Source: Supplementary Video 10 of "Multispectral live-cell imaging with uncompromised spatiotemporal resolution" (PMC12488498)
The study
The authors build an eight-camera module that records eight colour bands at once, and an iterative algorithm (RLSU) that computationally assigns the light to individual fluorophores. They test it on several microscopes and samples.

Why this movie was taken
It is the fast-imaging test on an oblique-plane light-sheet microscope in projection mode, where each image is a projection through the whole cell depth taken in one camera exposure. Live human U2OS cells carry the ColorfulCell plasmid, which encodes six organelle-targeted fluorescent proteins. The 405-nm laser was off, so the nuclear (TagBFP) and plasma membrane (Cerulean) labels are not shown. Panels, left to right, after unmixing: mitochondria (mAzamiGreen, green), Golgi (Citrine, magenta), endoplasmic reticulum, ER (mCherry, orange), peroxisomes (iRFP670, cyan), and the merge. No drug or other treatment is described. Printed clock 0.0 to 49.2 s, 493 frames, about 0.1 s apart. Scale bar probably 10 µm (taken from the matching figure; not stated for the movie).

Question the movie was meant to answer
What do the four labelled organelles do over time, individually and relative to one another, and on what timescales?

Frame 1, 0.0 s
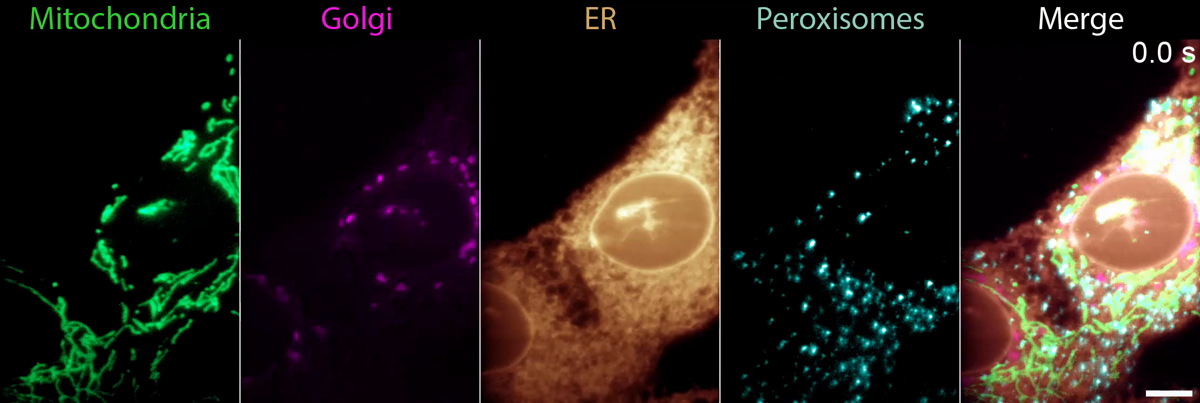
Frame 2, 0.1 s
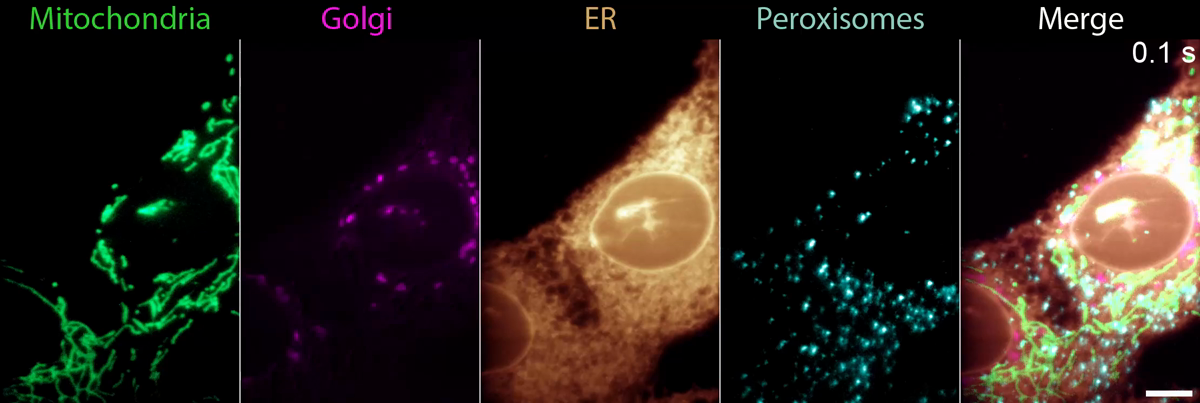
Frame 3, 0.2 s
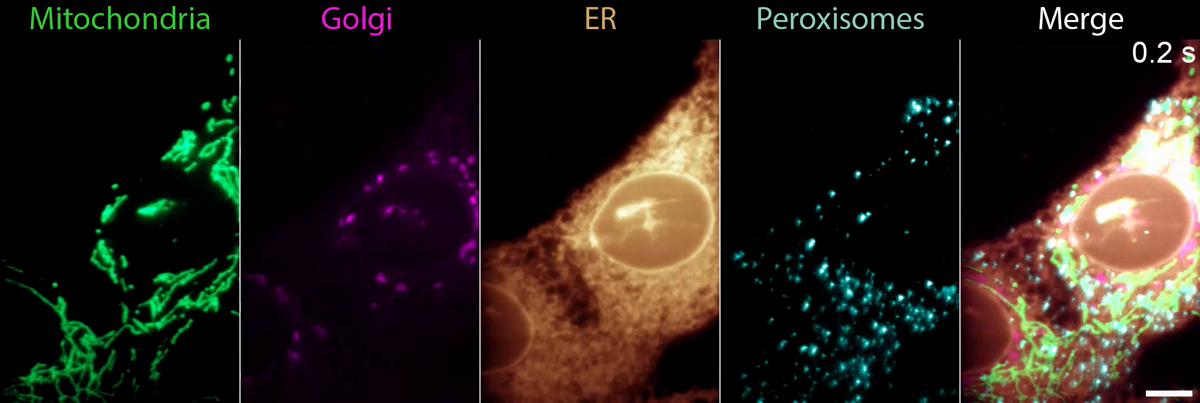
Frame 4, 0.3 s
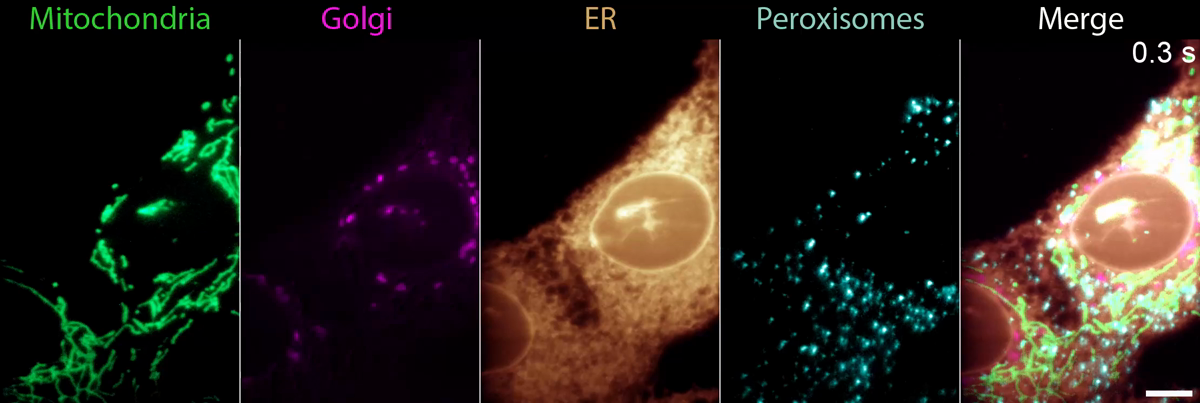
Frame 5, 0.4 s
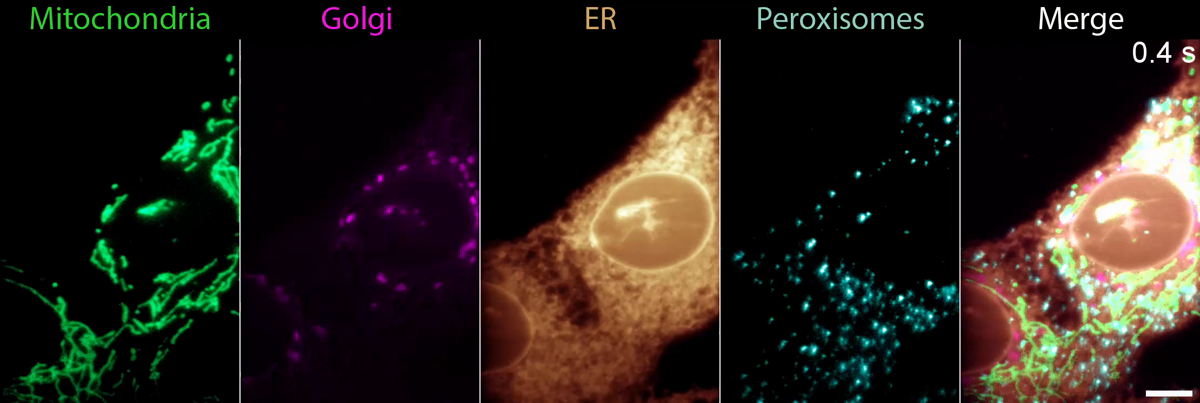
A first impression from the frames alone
A straight-sided, immobile body carries signal in several organelle channels within the nuclear outline. Frames: a compact rod saturates the merge. It is strong in the mitochondrial and ER panels, with peroxisome and Golgi signal at or beside it, and it keeps its shape and place for 49 s while cytoplasmic mitochondria bend and part. Knowledge: nuclear-envelope invaginations can hold cytoplasm and organelles. Inference: one possibility is mitochondria trapped in a deep, dead-ended fold. Another is that the rod is not an organelle set at all: a broad-spectrum autofluorescent or aggregated body could be divided among several fluorophores by the unmixing. Its blunt shape and immobility keep that alternative open, and the notes leaned mainly toward a fold.

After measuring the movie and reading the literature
Several organelles sit within a nucleus's outline
In one cell, a bright rod inside the nuclear outline turns out to be separate mitochondrial, Golgi and peroxisome structures lying along a branched ER-marked structure, probably a fold or groove of the nuclear envelope, rather than one glowing clump.

The decisive tests cannot be run on this file: it is a whole-depth projection with no z, lamin, nuclear label or raw spectra. The one indirect test, displacement of the nuclear label in Video 3, did not show it. What follows concerns one body in one cell, 1 of 3 nuclei in Fig. 5b.

Inside that nuclear outline a bright rod persists through the movie. The first reader saw one blunt, immobile body carrying several organelle colours, and weighed a nuclear fold full of organelles against an autofluorescent clump divided by the unmixing.

The clump reading is unlikely. Mitochondrial signal is a tapered rod of about 7 by 3 um. Golgi signal is four puncta, one on the rod and two where mitochondrial signal is nearly absent. Peroxisome signal is a doublet, one spot on the rod and one at its flank. ER signal is a branched network as bright as the nuclear rim, with a second hub, arms and a tail. One shared map holds 67% of the signal, against 96% for a simulated single body. Yet mitochondria, Golgi and ER overlap more here than in a cytoplasmic window, so some bleed-through at the clipped rod is possible.

The signals also change differently. Near 27 s the doublet becomes one spot in about half a second; peroxisome correlation drops to 0.81, mitochondria and ER stay above 0.99, and Golgi dips to 0.94. After 40 s one Golgi element stretches while the mitochondrial map holds at 0.98. Each event was seen once.

The ER outline is static relative to the nucleus, but the body does not keep its shape: mitochondrial area falls by about a quarter. Nor is its stillness exceptional, 0.95 against 0.76-0.93 for cytoplasmic mitochondria.

The likeliest reading, about 70%, is ordinary organelles in an inpocketing of the nuclear envelope. Enclosure, depth, dead end and origin are inferred. A dent or ER sheet above or below the nucleus is the serious rival. One of four other movies shows a related arrangement, in 1 of 2 cells; three do not in the frames viewed.

Fig. 5a,b displays the structure, while the text and panels c-f treat a cytoplasmic box. The supplementary PDF was unavailable. Organelles in nuclear invaginations are established. What may be added is a live view of four organelles together, in one cell. A z-stack with a lamin label would settle it.

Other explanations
1. Organelles above or below the nucleus in a shallow dent or a perinuclear ER sheet: about 25%. For: whole-depth projection cannot exclude it; Golgi and peroxisome spots overlie nuclei in other cells. Against: the compact, rim-bright, branched ER pattern and its lock to the nucleus (r 0.98), though cytoplasmic ER also held 0.93.

2. One broad-spectrum autofluorescent or aggregated body split by unmixing: about 4%. For: three-channel overlap at the rod (0.76-0.78), clipping, and a small Golgi dip at the same moment as the peroxisome step. Against: 67% versus 96% shared map; Golgi puncta where mitochondria read 3 and 15; peroxisome map falls to 0.81 while mitochondria and ER stay above 0.99. Raw spectra would be needed to close it.

3. Partial bleed-through of bright mitochondrial signal into Golgi and ER at the rod: may add to the overlap whichever reading holds; does not explain the ER network or off-rod puncta.

4. Mitochondria free in nucleoplasm: about 1%. Nothing here supports it.

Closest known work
NEAREST OPENED: PMC9243388, review of the nucleoplasmic reticulum. Same: invaginations of both nuclear membranes have a cytoplasmic core, associate with several organelles, and some cross the nucleus while others end inside it. Its reference list names Lui et al. 2003, on tubular structures in HeLa nuclei 'with the Involvement of Mitochondria' (title only, not opened). Differs: in the parts read, no live view of four organelles.

PMC7140638 (opened): electron microscopy of heart cells shows cytoplasm with organelles including mitochondria inside a nuclear invagination, and says confocal alone cannot tell this from mitochondria in nucleoplasm. Differs: heart tissue; also claims mitochondria without an envelope.

PMC13215604 (opened): type II invaginations with late endosomes, one to three per healthy cell, more prevalent in cancer cells. Differs: fibroblasts and virus; no mitochondria, Golgi or peroxisomes in the passages read.

PMC5547041, PMC10415338, PMC5362417: abstracts only.

LEFT AS NEW: a live view, in one cell, of Golgi and peroxisome signals together with mitochondria in such a structure, with changes over seconds. I did not find this in ten title-and-abstract searches, which is a limited search.

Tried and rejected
Drift: none. Shared-shape test with a simulated single-body control: rejects one shape (67% against 96%), but a real cytoplasmic window overlaps less than the body does. Nuclear-label exclusion in Video 3: not shown. Phase correlation was unstable in low-contrast windows and was not used for motion claims. Faster loss of mitochondrial signal in the body could be bleaching, z movement or shrinkage and is not interpreted; whole-panel ratios were 0.89 mitochondria, 0.93 Golgi, 0.95 ER, 0.87 peroxisomes, against 0.73, 0.94, 0.95 and 0.82 in the body window. Membrane potential and raw spectra cannot be tested.

